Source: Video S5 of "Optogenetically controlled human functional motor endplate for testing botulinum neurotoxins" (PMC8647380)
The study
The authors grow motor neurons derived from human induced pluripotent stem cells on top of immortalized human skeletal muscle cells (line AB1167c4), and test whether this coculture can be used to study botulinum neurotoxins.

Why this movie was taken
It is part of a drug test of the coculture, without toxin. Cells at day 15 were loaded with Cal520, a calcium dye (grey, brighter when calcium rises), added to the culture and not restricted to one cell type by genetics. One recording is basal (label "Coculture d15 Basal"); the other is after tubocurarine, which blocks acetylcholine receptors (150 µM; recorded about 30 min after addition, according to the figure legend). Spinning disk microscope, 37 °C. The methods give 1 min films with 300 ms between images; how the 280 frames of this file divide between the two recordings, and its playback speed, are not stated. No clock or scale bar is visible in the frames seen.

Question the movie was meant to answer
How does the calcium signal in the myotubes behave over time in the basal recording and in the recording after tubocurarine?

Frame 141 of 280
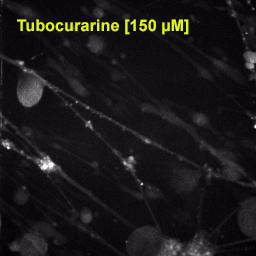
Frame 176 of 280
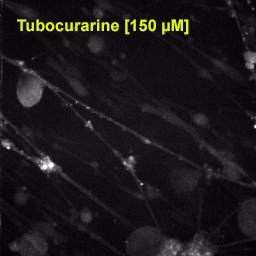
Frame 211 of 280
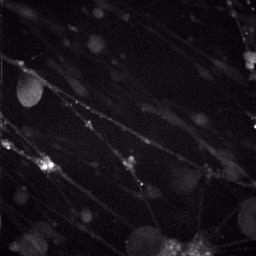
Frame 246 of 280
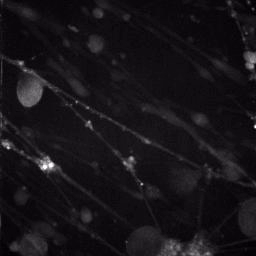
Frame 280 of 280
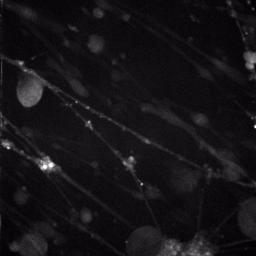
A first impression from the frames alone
Tubocurarine silence spans every active cell shape and leaves no residual events. Seen: about a dozen cells of different shapes and firing rates made brief transients in frames 1-140, and none is seen in 141-280. The broad cell alone had about 40 events with pauses of no more than about eight frames. Known: tubocurarine blocks muscle nicotinic receptors and can inhibit neuronal ones. Inference: nearly all recorded activity, including in the fastest cell and in possible neurons, depended on acetylcholine receptors, with little muscle-generated activity left. Silence in non-muscle-like cells would suggest an effect upstream of the junction or on neuronal receptors. A half-hour gap without a vehicle control or washout leaves general rundown possible.

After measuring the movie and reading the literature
Curare silences muscle, but neuron-like cells still flash
After tubocurarine none of the muscle-type cells followed shows a calcium flash, but, contrary to the first reading, small neuron-like cells and a thin strand in the same recording do flash.

The tests that would settle the cause cannot be run here: no vehicle half hour, washout, direct muscle stimulation or neuronal marker. One test went against a simple story: of seven neuron-like sites active under the drug, only one showed slow events at its matched basal site. Focus and brightness differ, so this may be visibility, but unchanged firing is not shown.

A motor neuron makes a myotube flash by releasing acetylcholine onto nicotinic receptors, so tubocurarine should silence muscle. Whether neurons fall silent too is a separate question. The first reader saw silence everywhere and inferred that nearly all activity, perhaps including neurons, needed acetylcholine receptors.

The muscle half holds. Seventeen regions, at most 15 cells, gave 115 basal transients and none under the drug; in the five firmly matched cells the count is 54 against 0. A test needing no matching agrees: large bright rises occur in 75 of 125 basal frames and 0 of 125 drug frames. Events scaled to a fifth would still have been caught in seven of eight regions, though fewer of them.

The claim of no residual events fails. Twenty-eight transients occur at seven small bright sites in frames 142-280, mostly lasting two to four frames while muscle-type events mostly last one. The whole-field scan finds none when the sign is inverted. At three sites all 11 events raise the summed local intensity, and one event lights at least 23 pixels of strand at once. Two other sites do less well on that test, and single-site tests also pick up dips between events. Clustered bodies, beaded strands and slower decay suggest neurons; that is inference.

The best account, about 75%, is that the drug blocks transmission to muscle while at least some neurons stay active. Rundown is less likely, since untreated wells keep oscillating for hours, the tubocurarine GCaMP movie falls silent soon after addition, and other sites in this field are active. A direct vehicle control is still missing.

The paper reports and plots abolition in myotubes; nothing I read or viewed reports neuron-like events under the drug. The dissociation is already in print: in human self-organizing neuromuscular cultures, curare abolished muscle calcium without affecting neuronal firing (PMC10730704). What remains is a correction to the reading of this one movie.

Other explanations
1. First reader's reading, all activity silenced including possible neurons: refuted as stated by 28 transients at 7 sites; about 3%. A partial effect on some neurons cannot be excluded.
2. Rundown, focus change or dye loss as main cause of muscle silence: about 10%. For: focus shift; Fig. 1j untreated points sit near 41 on a '% of baseline vs control' axis, normalisation unclear. Against: untreated wells keep oscillating at 4 and 7 h (Fig. 2e) and at 4 and 8 h in Fig. 4c and Figure S7 (GCaMP6f for the last two); other sites in this field are active; S7 movie silence is rapid. None is a Cal520 half-hour vehicle in this field.
3. Residual events are wobble or compression: about 4% overall, higher at (175,252). Against: 0 inverted sites in the scan, summed gain in 11 of 11 events at three sites, strand-wide event.
4. Residual sites are glia, myoblasts or dying cells: about 15% for all sites; likelier for the isolated spot (72,209).
5. Tubocurarine raised neuronal activity: cannot tell. Six of seven sites are active only in the drug half, but focus and brightness differ.

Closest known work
PMC10730704 (opened), nearest: human soNMJ culture, Fluo-8, spinning disk; 10 µM curare abolished muscle calcium 'without affecting the firing of the neurons' (Fig. 4a, Movie 3). Same dissociation, and stronger, as unaffected firing is claimed. Differs in culture, age (day 75), dye and dose. What is left as new: only that neuron-like events can be seen at 150 µM in this 2D coculture.
PMC6516829 (opened): 25 µM d-tubocurarine reduces glutamate-evoked muscle calcium in human 3D coculture; muscle sensor only.
PMC8647380 (source, opened): muscle silence.
PMC4408108 (search opening only): nicotinic receptors in human iPSC-derived neurons.

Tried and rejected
Global frame difference does not quantify the silence (compression noise). Hits at the caption step near frame 200 were discounted. Small peaks in the big round cell under the drug were rejected as noise. My earlier wording that neurons 'keep' firing was narrowed after matched basal sites showed events at 1 of 7. A rise in neuronal activity with drug is not claimed, since focus and brightness differ.

